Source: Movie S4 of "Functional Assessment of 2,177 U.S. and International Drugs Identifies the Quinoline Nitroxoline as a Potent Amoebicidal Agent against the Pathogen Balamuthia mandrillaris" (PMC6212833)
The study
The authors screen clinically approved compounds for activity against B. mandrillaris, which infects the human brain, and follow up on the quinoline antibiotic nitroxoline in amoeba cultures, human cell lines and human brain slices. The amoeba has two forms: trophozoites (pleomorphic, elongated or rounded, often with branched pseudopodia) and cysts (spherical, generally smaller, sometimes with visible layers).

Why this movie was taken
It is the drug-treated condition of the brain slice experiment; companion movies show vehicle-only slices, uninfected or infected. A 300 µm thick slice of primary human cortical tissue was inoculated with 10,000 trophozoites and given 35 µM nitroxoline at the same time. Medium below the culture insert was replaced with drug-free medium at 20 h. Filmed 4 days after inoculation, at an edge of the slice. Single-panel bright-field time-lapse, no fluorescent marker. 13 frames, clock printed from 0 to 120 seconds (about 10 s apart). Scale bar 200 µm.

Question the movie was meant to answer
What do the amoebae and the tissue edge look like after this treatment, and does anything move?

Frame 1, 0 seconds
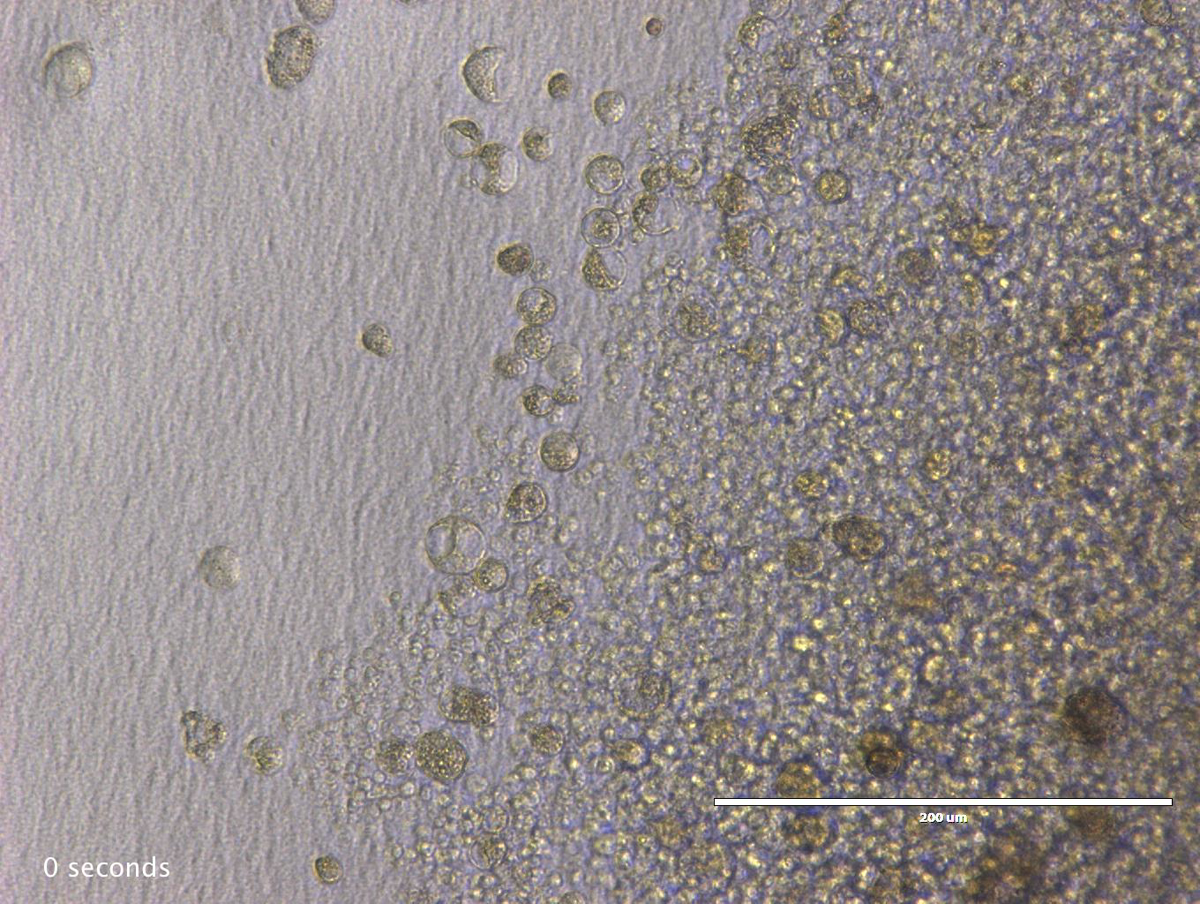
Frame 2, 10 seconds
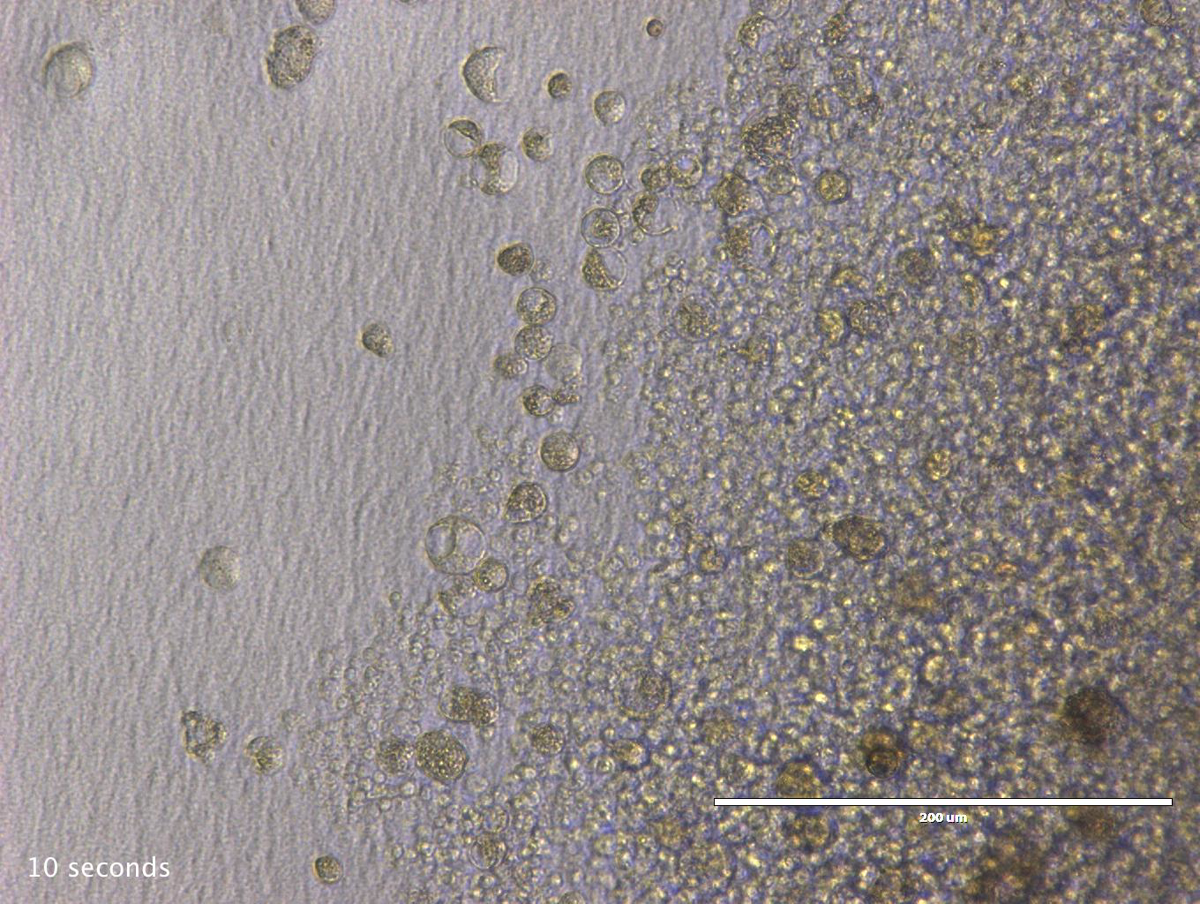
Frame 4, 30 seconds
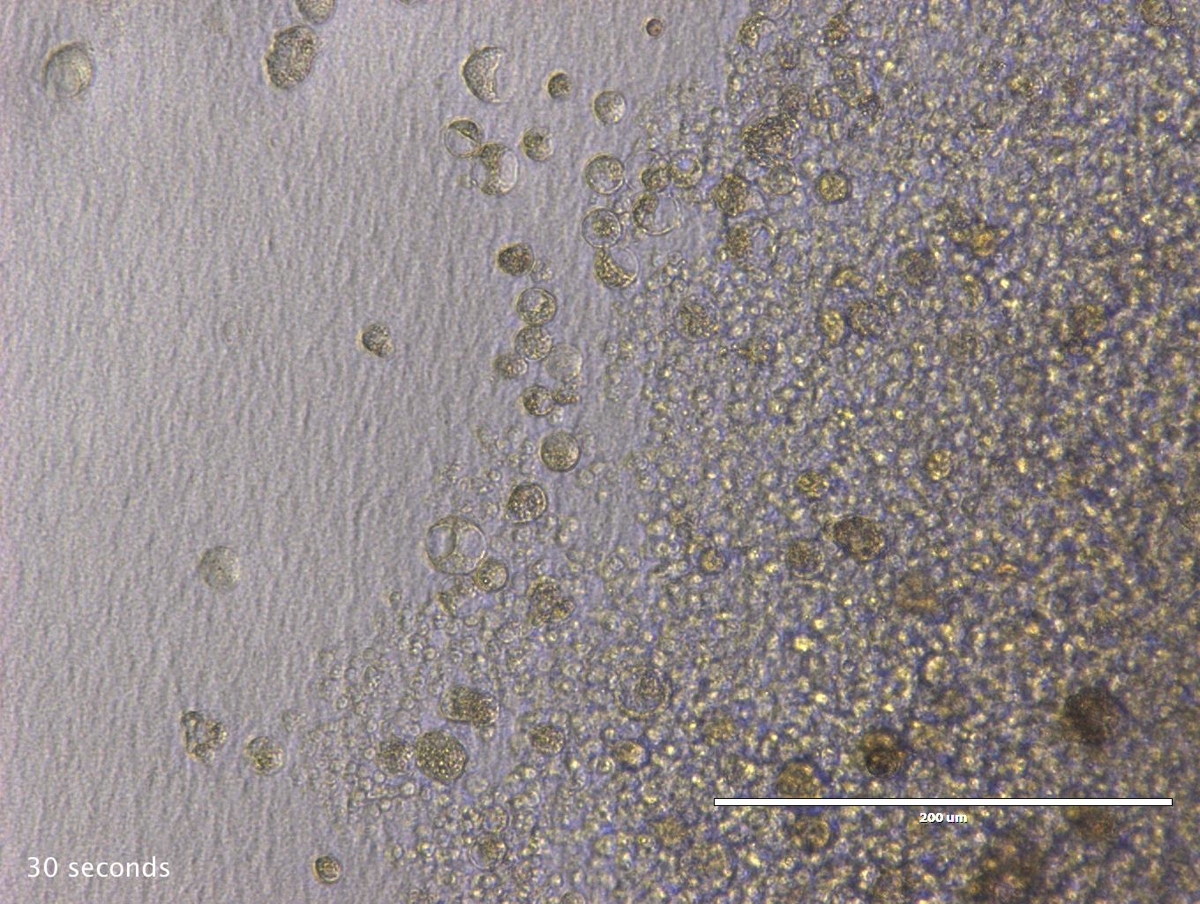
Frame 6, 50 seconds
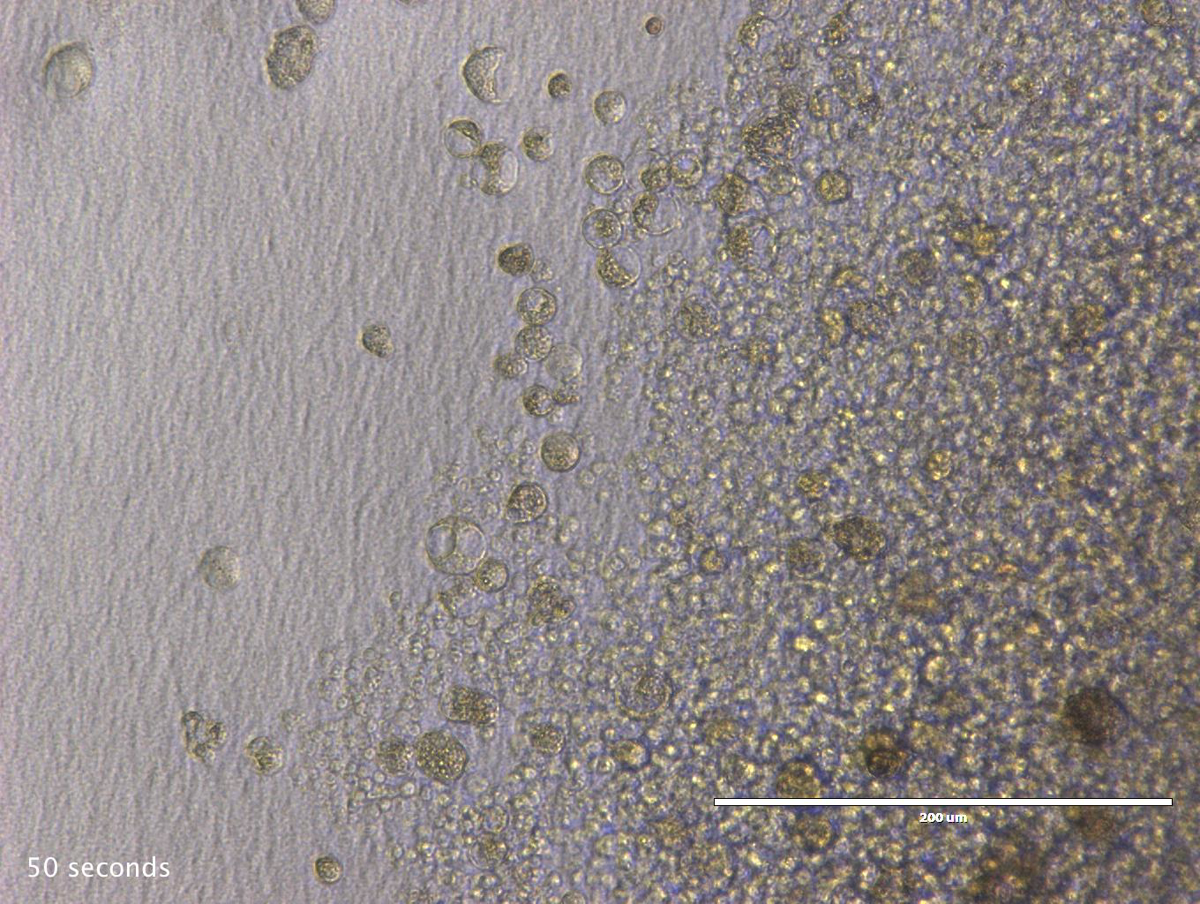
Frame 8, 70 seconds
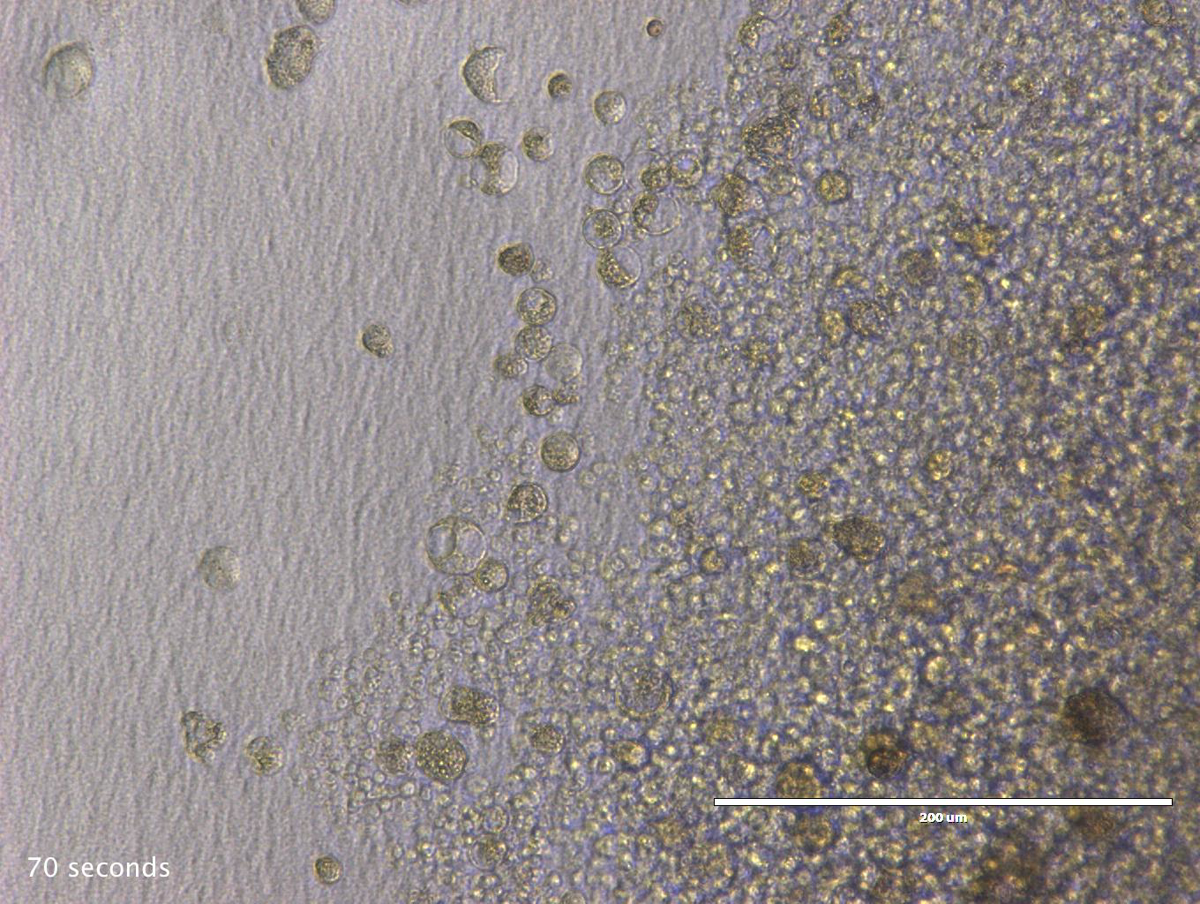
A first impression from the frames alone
One amoeba is jerked toward the tissue in the direction of the slice's slow creep: possible stick-slip on a surviving tether. Seen: this cell holds still, jumps about 5.5 µm toward the tissue between 20 and 30 s, turns its granular crescent, then settles within about 1 µm. Small border cells shift the same way in the same interval, and the whole slice creeps inward. Inference: the cell may still be attached to host tissue, with the creep loading an adhesion until it slipped. That would mean attachment outlasts crawling. The tissue creeps only about 0.5 µm in the first 50 s, so the stretch would have to predate the movie, or a rear attachment to the substrate must have given way. A fluid disturbance or a brief contraction of the cell cortex are alternatives.

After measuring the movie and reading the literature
A stalled amoeba snaps toward creeping brain tissue
In one drug-treated human brain slice, one rounded, non-crawling amoeba at the slice edge jumped about 5.7 µm toward the slowly retracting tissue and then settled, which may be the release of a stretched connection, but it happened once and no connecting strand was seen.

The cause of this jump is untested: it is one event, sampled every 10 s, with no strand visible and no measure of force, adhesion or viability. The jump itself is sound. Four days after drug treatment, one round amoeba at the slice edge moved 5.7 µm toward the tissue between 20 and 30 s and turned about 21°. None of 35 other tracked positions made such a move, and no stage or focus shift accompanied it.

The reader proposed that the slice's inward creep loaded an attachment that slipped. The creep is real, about 0.5 µm per minute, and nearly absent in the uninfected control. The jump follows its direction. Border cells next to the amoeba stepped the same way, fading to ordinary creep over roughly 50 to 65 µm, and the touching neighbour turned with it. The most useful evidence is what came before: the border patch crept at about half its later speed, whereas tissue farther off kept a constant speed. It is the lowest of 24 separate blocks. Tissue that is moving away lags only if held. The gradual settling afterwards would fit a viscoelastic link.

Several results count against this. Most of the lag lies in one of two intervals. An adjoining edge strip without a clear step crept just as slowly beforehand, and one distant disc lagged as much with no jump. The cell's own slight drift before the jump is no precursor, since 16 of 35 positions reach a step of that size. Afterwards the cell moved less than half as far as a nearby border cell, so it is not tied rigidly to the tissue. The stretch would need about 11 minutes of creep, before filming began. I put tension release at about 45%. A local slip of the thin liquid film on the culture insert, a twitch that pushed the border cells, or the patch coming unstuck remain open.

The paper describes nonmotile cysts and does not mention the jump; its brain-slice figures are stills and its three companion movies cannot test it. Active Balamuthia trophozoites are known to anchor to human cells and rotate, and Acanthamoeba tethers rupture under pulling. What remains new is a single passive snap by a treated amoeba. Whether a living adhesion outlasts crawling is not shown. The practical point is modest: a displaced amoeba in such a movie need not have crawled.

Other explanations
(a) Local slip of the thin liquid film or meniscus on the culture insert, about 25%. For: slices sit on an insert (Methods); it can pull one cell and the nearby border cells and then relax. Against: amoebae 71 to 105 px away on the bare side mostly moved 0.06 px or less in that interval; no meniscus line seen. Not excluded. (b) The cell contracted, rolled or twitched and pushed the border cells, about 15%. For: pushing gives the same direction and decay; the cell is then left loosely coupled. Against: no pseudopod seen, no resolved size change, earlier lag unexplained unless the push also freed the patch from the membrane. (c) The border patch came unstuck from the membrane and dragged the cell, about 12%. For: faster creep afterwards, slow creep also in the adjoining edge strip. Against: the cell moved about 10 times farther than the patch. (d) General flow, stage knock, drift, focus or frame fault, about 3%: membrane and free cells stayed and the new position persists to frame 13.

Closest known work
NEAREST OPENED: PMC9235117: live Balamuthia trophozoites attach to human neuroblastoma cells, anchor and rotate. Same organism and host-cell anchoring; differs in being active, untreated cells with pseudopods. What is left as new is one passive snap by one treated, non-crawling cell beside creeping tissue, with the link unseen. PMC5417443 (opened): Acanthamoeba pulled by a mannose-coated cantilever shows stepwise rupture and membrane tethers; same physical idea, different genus, imposed pulling. PMC3360340 (opened): bulk binding of Balamuthia to brain endothelium, over 90%; no single-cell mechanics. PMC7691445 (not opened, abstract): Acanthamoeba trophozoites and cysts both adhere to plastic. PMC6212833 (source, opened): same movie, jump not mentioned.

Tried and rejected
Drift, focus and frame faults. General flow. Visible tether: none in averaged frames. Pre-jump drift as a precursor: withdrawn, 16 of 35 positions reach such a step. Rigid-fit sub-pixel steps disagreed in sign with the membrane and were replaced by a calibrated tracker. Overlapping-disc rank replaced by 24 separate blocks. Internal texture change does not separate this cell from others, so it gives no live/dead answer. Small dark cell at the top, frames 6-7: a small shift only. First dense-field run printed nothing and was repeated. The explant stick-slip search found nothing matching.

